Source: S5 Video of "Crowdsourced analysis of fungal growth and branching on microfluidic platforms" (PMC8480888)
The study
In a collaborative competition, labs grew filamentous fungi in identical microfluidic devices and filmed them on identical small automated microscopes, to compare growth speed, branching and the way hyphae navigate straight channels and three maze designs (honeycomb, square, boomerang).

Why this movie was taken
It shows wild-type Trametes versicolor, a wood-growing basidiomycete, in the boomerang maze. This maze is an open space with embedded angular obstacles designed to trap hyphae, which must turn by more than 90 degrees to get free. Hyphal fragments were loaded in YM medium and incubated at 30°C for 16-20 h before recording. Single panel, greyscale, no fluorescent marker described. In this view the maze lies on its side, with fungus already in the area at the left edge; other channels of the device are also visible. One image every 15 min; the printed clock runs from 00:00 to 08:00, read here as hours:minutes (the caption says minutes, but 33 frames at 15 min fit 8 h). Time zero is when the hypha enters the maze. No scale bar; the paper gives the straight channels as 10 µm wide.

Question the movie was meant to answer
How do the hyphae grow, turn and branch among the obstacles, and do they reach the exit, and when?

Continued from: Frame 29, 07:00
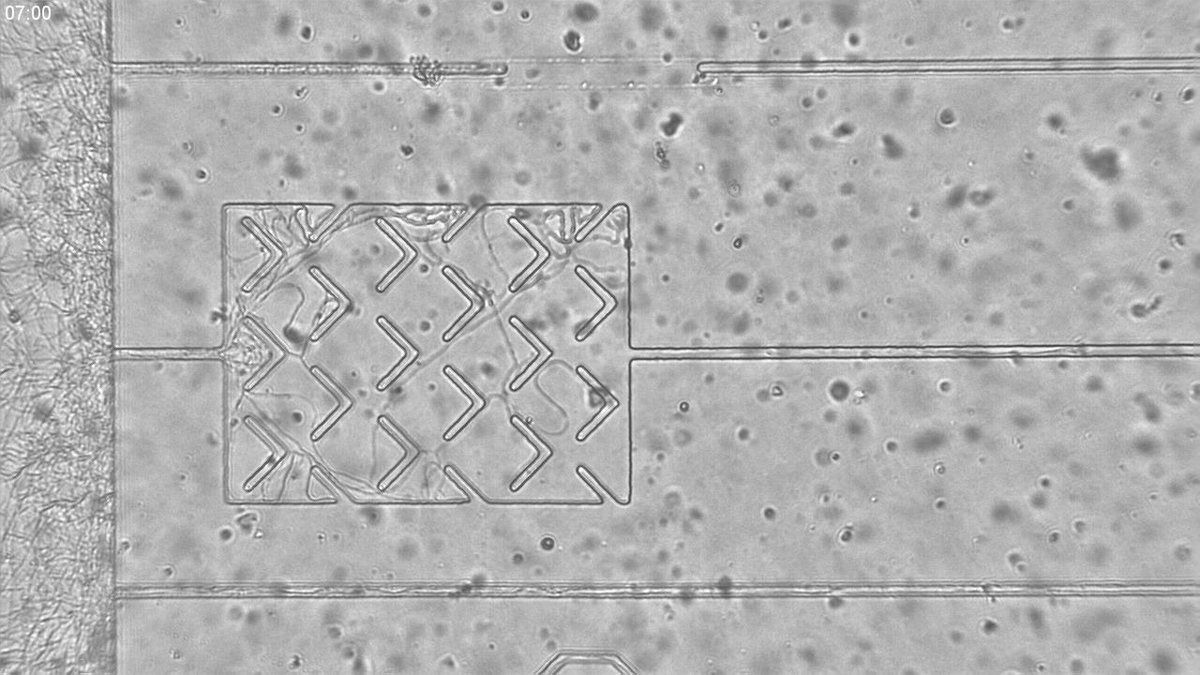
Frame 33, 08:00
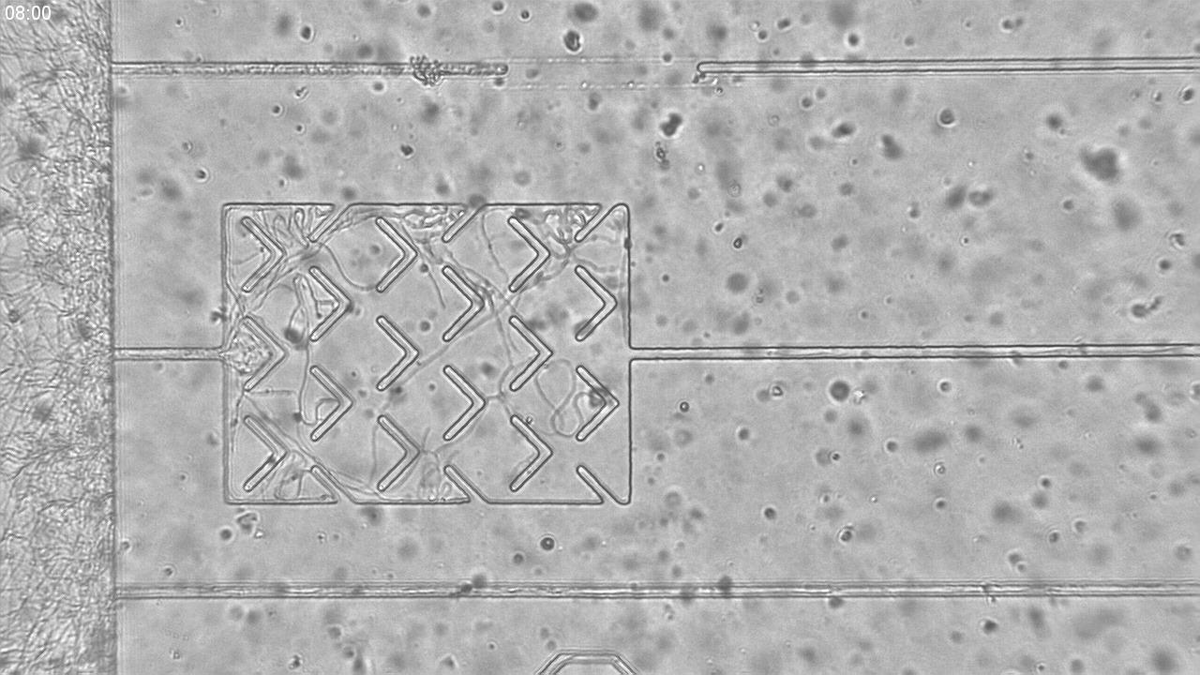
The colony is still converting trapped growth into new exploration, including a second approach to the exit. By 07:30 a new hypha runs down the end wall from the corner tangle. Its tip advances at roughly 2 µm/min and by 08:00 has almost reached the exit mouth, beside the path of the first. It is probably a branch led by the same wall, with no attracting signal needed. In the channel, the first hypha reaches the edge of the view by about 07:30, some 570 µm inside. Behind it, from a dense spot about 140 µm in, a probable side branch extends forward from 07:15 at about 1 µm/min.

From the crowded side-wall wedges, new strands head inward. By 08:00 one bows in a wide arc from the first wall obstacle to the next V, and others cross toward the mid-maze Vs. On the opposite side, thin strands radiate from beside a V's vertex near the wall. These are probably branches behind stalled apices, although slipped tips could look the same.

Near the inlet, the strand that had reached the next V's free end grows into its pocket and curls there by 08:00. The hypha in the last-row pocket also keeps looping without escaping. Taken together, the fungus exits within about 4 h 40 min through persistent extension, buckling, branching and wall-following. Later growth is shared between the successful route and the traps.

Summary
*Trametes versicolor* explores the maze by extension confined to hyphal tips, probably driven by turgor and vesicle supply to each apex. Stiffened walls behind the tips preserve their paths. A hypha entered the first pocket by 00:30, and growth had escaped on both sides by 01:15. Two leaders then advanced at roughly 3-5 µm/min, sliding along obstacle faces and holding their headings across open gaps. When an apex was trapped, its shaft kept lengthening and buckled, and a branch repeatedly grew from the bend while the old limb stayed behind (02:15, 03:15, 05:15, 07:00). By 03:30 one leader's growth had crossed the maze but was caught in a far corner. At 04:15 a branch left its buckled shaft along the end wall, and it entered the exit between 04:30 and 04:45. That hypha grew along the channel at about 3.3 µm/min and reached the edge of the view by about 07:30. Meanwhile more hyphae filled the inlet side, dense folds filled pockets and wall wedges, and by 08:00 a second hypha had followed the end wall almost to the exit mouth.

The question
The movie answers most of it. Growth: tips slide along walls, keep their heading past vertices (01:30-02:00, 02:45-03:30) and buckle when blocked (02:15, 04:00, 07:00). Turning: the clearest escapes past 90 degrees are not made by the apex turning round; the shaft bows backward and a new tip starts at the bend. Branching: these forks are the best evidence, because both limbs are visible together. In the first pocket and the crowded wedges, branches, followers and slipped tips still cannot be separated. Exit: yes, at about 04:37 by interpolation, bracketed by an empty channel at 04:30 and a tip about 20 µm inside at 04:45. The route is traced: a branch from the corner-trapped leader, along the end wall and into the opening. One hypha was inside by the end, with a probable side branch and a second hypha close to the mouth.

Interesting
1. Pinned hyphae buckle into loops and zigzags (07:00-08:00). Continued extension is near certain. Buckling may aid escape by carrying a bend to an opening, where a branch can leave; confidence is moderate. Varying pocket size or turgor, and measuring tip force with deflectable pillars, would test it.

2. Blocked hyphae branch from bends behind the apex rather than splitting at it. In *Neurospora crassa*, near-frontal collisions make the Spitzenkörper disappear and the tip split in two [PMC6613077], whereas *Pycnoporus cinnabarinus*, another wood-decay basidiomycete, branches several hyphal diameters behind its tip [PMC12109565]. The pattern is well supported here; its cause is not. Bending, or vesicles no longer used at the apex, could each trigger it. Faster imaging at higher magnification, with a vesicle dye such as FM4-64, could show whether the Spitzenkörper disperses before the branch forms, and bending free hyphae would test curvature alone.

3. Wall-following, not directional memory, led to the exit, and a second hypha repeated it after about three hours while traps kept filling. This suggests that success sends back no strong short-term signal. Confidence is low: this is one maze, and nutrients were probably similar everywhere. Moving the exit away from the walls would test contact guidance, and a nutrient reward beyond it would test for recruitment.

